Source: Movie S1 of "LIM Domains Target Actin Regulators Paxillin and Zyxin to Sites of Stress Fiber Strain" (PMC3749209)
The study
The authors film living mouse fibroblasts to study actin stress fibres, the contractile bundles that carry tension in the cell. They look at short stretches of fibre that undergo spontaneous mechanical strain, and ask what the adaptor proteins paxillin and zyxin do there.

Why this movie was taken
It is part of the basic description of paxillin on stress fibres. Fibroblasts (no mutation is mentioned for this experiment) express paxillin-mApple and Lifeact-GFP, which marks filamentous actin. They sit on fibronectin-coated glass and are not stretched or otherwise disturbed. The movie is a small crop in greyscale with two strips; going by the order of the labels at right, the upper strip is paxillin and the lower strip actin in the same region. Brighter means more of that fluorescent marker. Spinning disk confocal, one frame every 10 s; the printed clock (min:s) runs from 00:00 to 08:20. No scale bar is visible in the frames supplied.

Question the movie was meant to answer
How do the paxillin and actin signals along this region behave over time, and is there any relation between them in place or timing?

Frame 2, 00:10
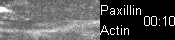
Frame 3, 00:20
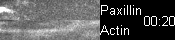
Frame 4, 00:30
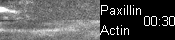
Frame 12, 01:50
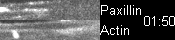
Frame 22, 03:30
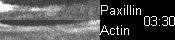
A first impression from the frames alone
A dense, blunt actin segment of the outer fibre runs inward past the main bundle, as if that fibre had snapped. Frames: from 01:50 an intense Lifeact segment lies at the outer border of the actin strip. Its adhesion-facing end looks abrupt, most clearly at 02:50. By 03:20 it has moved inward by roughly a quarter to a third of the visible length, whereas the main bundle's inner part moves only about a tenth. No paxillin enrichment matches it. Inference: it could be the recoiling, compacted end of a failed outer fibre sliding past its neighbour, which would release the free edge just when it sweeps in fastest. It would also mean paxillin marks the extended side and not the contracted end. The strip border cuts this fibre, so an oblique bundle moving sideways into the crop could mimic part of the motion.

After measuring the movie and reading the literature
Bright fibre segment glides inward without clearly snapping
In one movie, a bright, blunt-ended piece of an outer actin cable slides inward past its neighbour at the pace of an ordinary over-stretched cable, with dim actin still ahead of it, so a clean snap looks less likely than a stretch, but the crop cannot settle it and the dim part is not seen to recover.

The movie shows stress fibres near a focal adhesion in one undisturbed fibroblast. A stretch of the main bundle thins and lengthens while paxillin collects on it: the strain site the authors meant to show. The first reader noticed a dense, blunt piece of actin sliding inward at the free edge, and suggested that an outer fibre had snapped.

Two tests must be stated first. Whether the fibre is severed cannot be tested in this crop. And repair, which would have argued against severance, is not seen: the edge that brightens later lies in the rows of the main bundle, and total actin there falls.

The piece itself is real (one segment, one cell). Its front moves from column 60 to about 88 in ninety seconds, 29% of the visible length, while the inner boundary of the main bundle moves 13%. The front is sharpest at 02:50 and lines up across all visible rows from about frame 16, so sideways drift under the crop border is not enough, although the fibre does enter from beyond it. It carries no extra paxillin.

A clean snap is the weaker reading. The motion is gradual and slowing, never above 5.5 pixels per frame. About 2.5 um in ninety seconds is near the paper's usual strain event, 2-5 um mostly in under a minute. Ahead of the front a dim actin ridge, separate from the main bundle, is measured in six of six frames from 02:00 to 02:50, and in fixed rows until about 03:10-03:30. Farther towards the adhesion, 21-30 pixels ahead, paxillin is raised in nine of nine frames, 02:00-03:20.

Against this, paxillin next to the front is not raised after about 02:20, and the dim ridge could be cortical actin. My best account, at about 60%, is an outer fibre that stretched without complete severance, the bright piece being its unstretched inner flank. Partial rupture or slow pulling apart keeps about 20%, full failure about 15%. Faster inflow of the free edge coincides in time; that the fibre caused it is untested.

Of two opened movies with an actin channel, one repeats the picture. In S6, from cells without zyxin and with little paxillin, a blunt bright segment retreats along the strip border, its trailing edge moving from column 118 to 50 over eight minutes, while actin in the thinned strands falls from 181 to 88. The authors call such sites slow pulling apart without repair. S3 shows no blunt front. So a retreating bright flank is already in the paper's own material; only its presence on this outer fibre is unreported, and the published kymograph misses it.

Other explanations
Partial rupture of the outer fibre, or slow pulling apart without repair as in S6 (about 20%): fits the blunt front, dim remnant, no visible refilling and no paxillin next to the front; it differs from a strain site mainly in outcome, which the merger with the main bundle hides. Complete failure with a recoiling end (about 15%): for, the blunt front, the paxillin-free zone next to it, no demonstrated repair, and faster cell-edge inflow at frames 12-18 (mean edge row 1.3 to 4.9); against, gradual motion and the dim ridge. The paper calls breaks 'rapid and permanent retraction' and another says severing drives contraction 'over seconds'; a viscous, tethered recoil could be slower. Sideways entry of an oblique bundle as the whole story (about 4%): the fibre does enter from above the crop and its start stays 5-15 px from where the cell edge meets the crop, but the front moves together in several rows. Blob, ruffle, saturation, focus or bleaching (about 1%): blobs last 1-4 frames; this lasts over 10 with fibre shape.

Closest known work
Nearest: PMC3749209 (source, opened): flanks of a strain site separating, catastrophic breaks, and slow pull-apart (Fig 3G, Movie S6). Same process; what is left as new is only that a second, outer fibre in Movie S1 does this beside the main bundle (n = 1). PMC3711034 (opened, passages): AFM-damaged stress fibres thin, elongate, gather paxillin and zyxin, then recover; imposed damage. PMC11118565 (opened, passages): strain sites repair or rupture; zyxin bridges sustain force, largely in vitro. PMC5477492 (opened, passages): zyxin-dependent elasticity; severing drives contraction over seconds. PMC4559901 (opened, passages): laser-cut retraction sampled every 2 s for 80 s; fitted times not read, so no speed comparison claimed. PMC2954498 (Smith 2010): tried, not in the open collection, not read.

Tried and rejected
Refilling of the outer fibre: claimed in my first draft, rejected in fixed rows. Paxillin-bearing link up to the front: rejected beyond about frame 15 within 9 px. S3 as a milder repeat: rejected, no blunt front. Loss of the ridge at frame 19: partly a fault of my fixed-depth gap, which ran into the main bundle (edge-depth difference -0.1 at 19, -18 at 23; row-based ridge to 20-22); both reported. A single-row start of brightness: follows the crossing of cell edge and crop, replaced by a multi-row front. Front finding before frame 12 and after 28, and main boundary after 22, were unstable and not used. Upper-streak paxillin threshold failed from frame 16. Searches for cutting, rupture and parallel-fibre load sharing gave no direct match.

